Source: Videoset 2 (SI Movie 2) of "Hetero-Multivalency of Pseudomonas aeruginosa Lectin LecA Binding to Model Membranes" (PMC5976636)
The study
The authors examine how LecA, a four-site sugar-binding protein from Pseudomonas aeruginosa, attaches to artificial lipid bilayers containing one or more glycolipids. They use binding measurements, computer simulation and video microscopy of coated particles.

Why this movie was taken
It is one of three movies comparing bilayer compositions. There are no cells: the objects are silica beads coated with a lipid bilayer, here containing 1 mol% Gb3 (the glycolipid usually considered the major LecA ligand) plus 4 mol% LacCer (another galactose-terminated glycolipid). The companion movies use each glycolipid alone. Beads were added to LecA solution in a PEG-coated well. LecA's binding sites face in opposite directions, so one molecule could in principle link two beads. Single panel, inverted optical microscope, 20x objective; no fluorescent marker is described. 4.8 s per frame, 94 frames (about 7.5 min if none are skipped). No scale bar or printed clock; bead size is not given here.

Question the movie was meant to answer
How do the beads move, and what happens over time when they meet: do they separate or stay together?

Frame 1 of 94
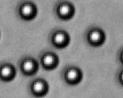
Each silica bead here stands in for a cell surface: it supports a fluid lipid bilayer carrying two galactose-terminated glycolipids, Gb3 at 1 mol% and LacCer at 4 mol%. LecA, far too small to see, is a tetramer with four galactose-binding sites. A single site holds its sugar weakly, but lipids that diffuse within the bilayer can gather under the protein, so several sites bind at once and hold it firmly. Because the sites face opposite ways, a tetramer sitting on one bead can offer free sites to another; LecA links giant vesicles carrying Gb3 in this way [PMC5792463]. Many such bridges, formed where two bilayers touch, could outlast the thermal motion that would otherwise pull the beads apart. Bridging also needs free glycolipid on the facing bilayer, so LecA that already saturates both surfaces could block it.

The beads now are dispersed. Nine lie largely in view, all in similar focus, as expected for dense silica settled near the PEG-coated floor, which should limit sticking. The two closest neighbours, in the loose central group, look near because of their dark rims, but about a third of a bead diameter separates their surfaces, so LecA cannot yet link any pair in view. Lasting contact after a collision would suggest crosslinking; repeated separation would argue against firm bridges.

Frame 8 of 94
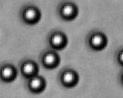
Thermal motion is bringing the bilayers together, but LecA has not visibly locked any pair. Over about 34 s the beads shift by up to about a third of their diameter in differing directions, so they are still mobile and not held by the floor. The central bead approached its neighbour on the left, the closest pair at the start, and then drew away within about 10 s. About 15% of a diameter still separated them at their nearest, far more than a protein of a few nanometres can span, so this was a near miss that never tested LecA.

That left-hand neighbour now almost touches the bead below it, after their spacing shrank steadily over the last few frames to within about 4% of a diameter of contact. The central bead has also closed on the bead above, but over a quarter-diameter still separates their surfaces. The lower pair is the better candidate for LecA crosslinking, because only a little fluid remains between its bilayers, but the encounter is too young to distinguish from another passing approach.

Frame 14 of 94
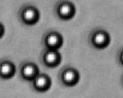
LecA has still not visibly locked the lower pair: after hovering within a few percent to a tenth of a diameter of contact, the two bilayers drew apart by roughly a tenth to a fifth of a bead diameter around frames 12–13, then closed again by frame 14. They probably never fully met, because even their nearest spacing left a gap of about 3–4% of a diameter, which on beads of micrometre size is well beyond LecA's few nanometres. Their return needs no bond, because neighbours that diffuse slowly often approach again before parting.

The central bead and the one above it have closed in and stayed close for about 15–20 s, while their joining axis swung nearly upright. Their merged dark rims hide a gap: the centres remain nearly a tenth of a diameter too far apart for touching beads of this size. A difference in height could not explain that, because tilting a touching pair brings its centres closer in this view. This is a near contact to watch, while the outlying beads remain separate and mobile.

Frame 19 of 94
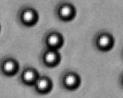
The lower pair has now joined, probably because LecA bridges have formed where the two bilayers meet. Between frames 14 and 15 the beads close the last few percent of a diameter, and from then on their centre spacing is constant to within about 1%. Their joining axis meanwhile tilts by nearly 20 degrees, then swings partly back, as a doublet carried by thermal motion would.

The central pair has also stayed close, now for about 40 s, with little pivoting, but it behaves differently. Its spacing wavers by a few percent and stays about a tenth of a diameter wider than the lower pair's, so fluid far thicker than LecA still lies between the bilayers. Fluid squeezed between close surfaces slows their separation, and that drag alone could keep this pair near without any bridge.

Lone beads move up to about a fifth of a diameter per frame, so the fixed spacing of the lower pair is suggestive, but five frames do not prove a LecA bond. The outer-left bead approaches the lower pair but keeps a visible gap, and the two pairs have not joined.

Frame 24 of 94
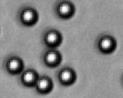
The lower pair holds, while the central near-contact loosens, which separates a joined pair of bilayers from one that was only lingering. The central bead and the one above it drew apart between frames 20 and 21, by about a tenth of a bead diameter, and have stayed apart for about 15 s. Such an easy release, from a spacing already wider than contact, suggests that LecA never bridged them. Drag from the fluid between nearby surfaces could explain why they lingered.

The lower pair keeps its spacing within about 1% while its axis turns, now for about 48 s since frame 14. That strengthens the case for LecA crosslinking, perhaps because glycolipids have had time to gather in the contact, though this remains inferred.

The outer-left bead comes closer to this pair by frame 23, leaving a gap of just over a tenth of a diameter, then backs off slightly, so capture is not established. The lower-right bead is also approaching the group, but remains separate.

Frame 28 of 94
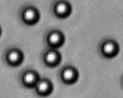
Thermal motion is freeing the uncaptured bilayers, while the lower pair still holds, now for about 67 s since frame 14. Its centre spacing stays constant within about 1% of a bead diameter, even as its joining axis swings by up to about 15 degrees. Over the same 19 s, the outer-left bead moves off by nearly half a diameter and opens a clear gap. That contrast makes simple crowding or sticking to the floor a weaker explanation for the pair. LecA bridges probably hold the spacing; the swinging axis shows only that the doublet is free to turn, since a rigid pair would turn in the same way.

The outer-left bead's escape is not strong evidence against adhesion: a visible gap remained, far wider than the few nanometres LecA could span. The central pair likewise loosens, then partly closes again, without reaching the lower pair's spacing, as expected for unbonded neighbours. The lower-right bead nears the central bead, then backs away. So proximity alone does not capture a bead, and no larger cluster has formed.

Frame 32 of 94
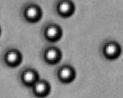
The central pair now comes fully apart, which shows that no lasting LecA crosslink held it. Its centre spacing creeps up over frames 28–31, then jumps by roughly 0.15 bead diameter by frame 32, mostly because the upper bead moves off. Escape of this kind fits Brownian motion, with drag easing as fluid fills the widening gap, though a chance step would look the same. Its wider spacing throughout means the bilayers were probably never within LecA's few-nanometre reach, although a touch between frames cannot be ruled out.

The lower pair holds its spacing within about 1% for 86 s since frame 14, while its axis turns irregularly by about 12 degrees overall. Both pairs have the same bilayers and LecA, so the difference probably lies in whether the surfaces ever met and bridges had a chance to form. The lower-right bead approaches the central bead again, but a gap remains and no third bead has been captured.

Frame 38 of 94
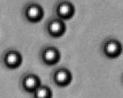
Thermal motion brings two new encounters, but neither shows lasting LecA capture. The lower-right bead closes on the central bead by frames 33–34, their rims seeming to touch, then retreats steadily to a clear gap by frame 38. Their closest centre spacing stayed nearly a fifth of a bead diameter wider than in the lower pair. Isolated beads look alike in size, so the bilayers stopped well beyond LecA's few-nanometre reach, and this does not test capture. The former central pair has moved farther apart, and its upper bead now closes on the upper-right one, but their spacing is also wider than the lower pair's and still shrinking.

The lower pair has now held for about 115 s. Its beads move about a third of a diameter as a unit, keeping their spacing within about 1% while their axis turns roughly 10 degrees and swings back. Their neighbours move differently, so shared drift is not the whole explanation, and LecA bridges remain the likeliest link.

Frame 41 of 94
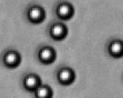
The upper encounter loosens without capture. The bead that left the central pair stops closing on its upper-right neighbour after frame 38. Their spacing barely changes until frame 40, then widens by nearly a tenth of a bead diameter by frame 41. At its closest it stayed about a fifth of a diameter wider than in the lower pair, so the merging dark rims hid fluid too thick for LecA to span. This was therefore a near miss so far, not a broken bond.

The central and lower-right beads both move away from each other and open their gap by about a quarter-diameter, as expected for unlinked beads diffusing.

The lower pair now holds for about 130 s, its spacing steady within about 1% and its axis hardly turning. This persistence fits many LecA bridges renewing one another as single sites let go. Non-specific sticking, for example at bilayer defects, could look the same, and this movie alone cannot exclude it.

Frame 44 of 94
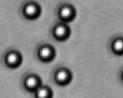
Diffusion has brought the two upper bilayers back toward each other. Their spacing widens a little more by frame 42, then closes by about 0.15 bead diameter by frame 44, until the dark rims meet again. Loose neighbours often approach again in this way, so the return needs no LecA attraction. Their centres are still about a fifth of a diameter farther apart than those of the lower pair, close to their earlier minimum, so fluid still fills a gap too wide for LecA to span and no bond has yet been tested.

Meanwhile the upper-left bead wanders off by about a third of a diameter, showing that unlinked beads remain mobile.

The lower pair has now held for about 144 s, with its spacing steady within about 1% and its axis pivoting only a few degrees, still consistent with LecA bridges that turn over without all releasing at once.

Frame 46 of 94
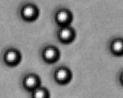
The two upper bilayers have come much closer together, but probably not close enough for LecA to link them. Their spacing drops by just over a tenth of a bead diameter by frame 45, then barely changes, while their axis swings through about 25 degrees. Diffusion slowed by the thinning fluid film would explain both. Their centres remain about a tenth of a diameter wider apart than in the lower pair, and a height difference could only bring touching centres closer in this view, so the gap still exceeds LecA's reach. Ten seconds is also too short to call this a bond.

The lower pair keeps its spacing within about 1%, now for about 154 s, although its axis turns roughly 10 degrees, as any joined pair could. The central bead closes on the lower-right bead by about a quarter-diameter, mostly through its own movement, but a gap still separates them.

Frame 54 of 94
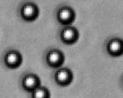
The close upper encounter ends without LecA capture. By frame 47, one frame after that near contact, the two bilayers jump apart by about a fifth of a bead diameter. They close most of the way again by frame 48, spread until they are about a third of a diameter beyond their closest point around frame 51, then partly close once more by frame 54. Such loose wandering suggests Brownian neighbours without a tether, and the gap that remained even at their closest makes this a near miss, though a touch between frames cannot be excluded.

The central and lower-right beads close by about a quarter-diameter by frame 49. They remain neighbours for 24 s, but their spacing fluctuates and stays about a quarter-diameter wider than in the lower pair, so no bond is indicated.

The lower pair holds its spacing within about 2%, now for about 192 s, while its axis turns by about 10 degrees. It survives intervals in which loose pairs part, which supports LecA crosslinking, although non-specific sticking remains possible.

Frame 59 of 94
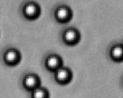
Diffusion has brought the central and lower-right bilayers into apparent contact, giving LecA its first fair test on a new pair. After drifting slightly apart at frame 55, they close step by step, by about a third of a bead diameter over the next 19 s. At frame 59 their centre spacing matches the lower pair's to within about 1%, closer than any of the earlier near misses. Glycolipids on both surfaces may now be within LecA's reach, but only this last frame shows that spacing, and a chance collision would look the same. If bridges form, the spacing should stop fluctuating.

The upper two bilayers behave as unlinked neighbours: they close slightly by frame 57, still about 15% of a diameter wider than the lower pair, then separate by about a third of a diameter by frame 59.

The lower pair keeps its spacing within about 1%, now for about 216 s, still consistent with LecA crosslinking.

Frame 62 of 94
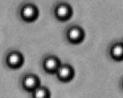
The new contact between the central and lower-right bilayers is passing its first test: LecA may now be bridging them. Bridging should stop their spacing from fluctuating, and over the next 14 s it stays constant to within about 1% of a bead diameter, matching the lower pair. Meanwhile their joining axis swings about 20 degrees in one direction, step by step, which a joined pair can do as one body. The fluid film squeezed between the beads could also delay parting, though, and an earlier pair stayed close for about 40 s before coming apart, albeit at a wider, less steady spacing.

The upper two bilayers show what unlinked neighbours do: they drift apart by another quarter-diameter by frame 61, then partly return.

The lower pair has now held for about 230 s, still within about 1%, while turning a few degrees. The outer-left bead approaches it but remains separate.

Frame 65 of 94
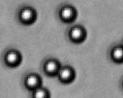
The central and lower-right bilayers stay together, now for about 29 s, which modestly strengthens the case that LecA is bridging them. Their centre spacing varies by only about 1% of a bead diameter. The beads also travel together by about a sixth of a diameter, while their axis turns another 5 degrees or so and then slows. An earlier, wider pair lingered for about 40 s before parting, so this contact has not yet outlasted what slow drainage of fluid alone might explain.

The upper two bilayers behave differently. They drift slightly apart, then close by about a quarter-diameter within one frame, a step that free Brownian beads can take and tethered ones should not. A gap beyond LecA's reach remains.

The lower pair has held for about 245 s. Its axis turns roughly 10 degrees, mostly in the last frame, without loosening. The nearest beads of the two doublets have also come about a quarter-diameter closer, partly because the doublets turn, while the outer-left bead backs away uncaptured.

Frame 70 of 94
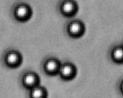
LecA now looks more likely to be bridging the central and lower-right bilayers, because this contact has lasted about 53 s and outlived the wider pair that parted after about 40 s. Their centre spacing stays within about 3% of a bead diameter and still matches the lower pair's. Meanwhile their axis turns about 10 degrees, mainly over the last two frames. A second lasting doublet makes a defect peculiar to the first pair a weaker explanation, but non-specific adhesion common to these bilayers, or slow separation, remains possible.

The upper two beads continue as unlinked neighbours: their spacing fluctuates by about a tenth of a diameter and remains roughly a third wider than a contact, too far for LecA to span.

The lower pair has held for about 269 s, its beads shifting down and back together. The doublets drift about a tenth of a diameter apart, so their earlier approach did not lead to joining. The outer-left bead nears the lower pair again, but a clear gap remains.

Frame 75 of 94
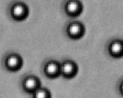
LecA still probably holds both doublets, because thermal motion now turns them without pulling them apart. The central and lower-right bilayers keep their spacing within about 1% of a bead diameter, now for about 77 s, while their axis swings nearly 20 degrees to lie level. The lower pair, together for about 293 s, turns about 15 degrees, mostly after frame 72, with similarly steady spacing. A rigid doublet would turn this way as well as one joined by flexible bridges, and the beads carry no marks to show rolling, so the turning says little about bridge or lipid mobility.

The upper two bilayers again behave as unlinked: their spacing widens by about a fifth of a diameter by frame 72, then largely recovers. Neither the outer-left bead nor the other doublet gets any closer to the lower pair, so growth into larger clusters remains untested. Non-specific adhesion could still explain both lasting contacts.

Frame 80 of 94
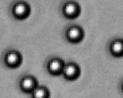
LecA probably still links both doublets, because each survives another 24 s of thermal motion that separates beads not in contact. The central and lower-right bilayers keep their spacing within about 1% of a bead diameter, now for about 101 s, while their axis turns steadily from level to roughly 17 degrees. The lower pair, together for about 317 s, turns about 10 degrees, mostly in one frame, and also keeps its spacing.

The upper two bilayers part by about a fifth of a diameter by frame 78, then partly return, as unlinked neighbours would. The gap between the doublets' nearest beads also widens by about 0.4 diameter, chiefly in two steps, through drift and turning, without either doublet breaking. They are therefore independent units, and larger clusters remain untested.

Which glycolipid anchors the bridges cannot be seen here. LecA might first bind Gb3 and then recruit the more abundant LacCer, but this movie alone cannot show it. Non-specific adhesion also remains possible.

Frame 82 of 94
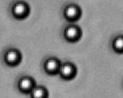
The upper two bilayers have diffused toward each other again, but LecA probably cannot reach across yet. Their spacing stays constant through frame 81, then closes by about a fifth of a bead diameter in one frame as both beads move inward. The dark rims now almost touch, yet the centres remain over a quarter-diameter farther apart than in either doublet. If the beads are alike, that gap far exceeds LecA's few nanometres, so this is another approach rather than a capture. Beads settled near the floor diffuse mainly in two dimensions, which makes repeated returns likely without any attraction.

The central and lower-right bilayers travel together by about a fifth of a diameter, with their spacing steady and their axis turning only a couple of degrees. This contact has lasted about 110 s and the lower pair about 326 s. Such shared motion fits LecA crosslinks, though non-specific adhesion would look the same. The outer-left bead remains free.

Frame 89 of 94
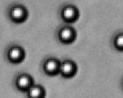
LecA, or another adhesive force, keeps both doublets intact, while the upper two bilayers again fail to bind. The upper beads close by nearly a tenth of a diameter at frame 83, loosen, approach again around frames 85–87, then part to their starting distance. Even at their closest, their centres stay about a fifth of a diameter wider apart than a doublet's, leaving fluid far thicker than LecA can span, so these approaches do not test binding.

The central doublet keeps its spacing within about 1% for 144 s since frame 59, as its axis swings back from about 20 degrees toward level, mostly between frames 85 and 88. The lower pair, together for 360 s, turns only several degrees. Neither has released in about 500 s of combined contact, which suggests slow detachment, as expected if many bridges share the load, though non-specific adhesion could match this. The outer-left bead approaches the lower pair by about a quarter-diameter, then retreats without touching it.

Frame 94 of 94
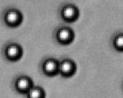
LecA, or a non-specific adhesion, still holds both doublets as the movie ends, so the contacts that formed fully have lasted while looser encounters separated. The lower pair has stayed together for about 380 s and the central pair for about 168 s, each holding its spacing within a few percent of a bead diameter. The central pair rocks through level by about 10 degrees and partly back, as thermal motion would rock any joined pair.

The upper two bilayers close by about a tenth of a diameter at frame 90, then open by about a fifth by frame 94. Their minimum is again about a fifth of a diameter wider than a doublet's. They came closer at frame 46, so nothing fixed about these two beads keeps them at this distance; they simply have not diffused into contact.

The outer-left bead leaves the lower pair and nears the upper-left one without touching. Beads thus meet and part freely until very close contact. Two doublets suggest durable bridging, but cannot prove LecA specificity or show each glycolipid's role.

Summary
Each silica bead supports a lipid bilayer carrying Gb3 and LacCer. LecA should crosslink two beads only when opposing sites bind glycolipids across a gap of a few nanometres. Mobile lipids could then add bridges, so that many weak bonds share the load. LecA and the lipids are not visible here, so bonding is inferred from how the beads move.

The beads start dispersed and diffuse. The lower pair comes within about 4% of a diameter of contact at frame 8 (about 34 s), parts around frames 12–13, then closes fully at frame 15 (67 s) and holds for the remaining 380 s or so. The central bead lingers about a tenth of a diameter from the bead above it, loosens at frames 20–21 (about 95 s) and is clearly free by frame 32 (149 s). It later joins the lower-right bead at frame 59 (278 s) and stays joined for 168 s, to the end. The upper two beads repeatedly approach, most closely at frames 45–46 (about 215 s), but never stay together. The movie ends with two doublets and no larger cluster.

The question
Beads move irregularly, as expected for Brownian motion, and encounters end in two ways. Two pairs reach the closest spacing and stay together, each with a spacing that wavers by only about 1% of a bead diameter. Encounters that stop at a wider spacing separate: the lower pair's first approach, the central pair (at least 9% wider) and the upper pair (also 9% at best). So the beads do meet and bounce apart, but no pair seen at contact spacing released. A brief touch between frames, 4.8 s apart, could be missed, and two doublets are a small sample.

The companion movies help. With Gb3 alone, all six tracked contacts hold for as long as they can be followed, and clusters of three and four form. With LacCer alone, beads reach the same spacing but come apart after anything from one frame to about 200 s. General stickiness of the coated beads is therefore not enough to explain lasting contact; Gb3 probably stabilises it. The central pair's 168 s alone would not exceed the longest LacCer-only contact, but the lower pair's 380 s does. Only a LecA-free or galactose-blocked control would prove that LecA is the link.

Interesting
1. Mixed beads had fewer captures than Gb3-only beads, and several near encounters failed. Bilayer chemistry may lower the chance of bonding, or beads may simply have met less often. Confidence is low, because the failed approaches here kept a visible gap. Optical tweezers could press pairs together for set times at different LecA doses.

2. The central pair lingered for about 45 s, and the upper pair stayed neighbours for about 270 s, without binding. While the central pair was close, its frame-to-frame changes in spacing were about a third of those of the looser upper pair, roughly as expected when fluid between close surfaces resists their motion. I am fairly confident that no attraction is needed. Tracking many pairs with and without LecA, against Brownian simulations, would test it.

3. Both doublets turn without loosening; the central pair swings nearly 20 degrees over frames 70–75. A doublet's turning cannot show whether the contact slides, but trios in the companion movies can. With Gb3 alone, their internal angle stays fixed to about 1 degree for roughly 90–180 s, whereas with LacCer alone it flexes by more than 10 degrees while both contacts hold. Gb3-based contacts are thus locked and LacCer ones compliant. Which type the mixed bilayer makes is unknown, since no trio formed here. Marked beads, or labelled LecA and glycolipids at the contact, could show it.

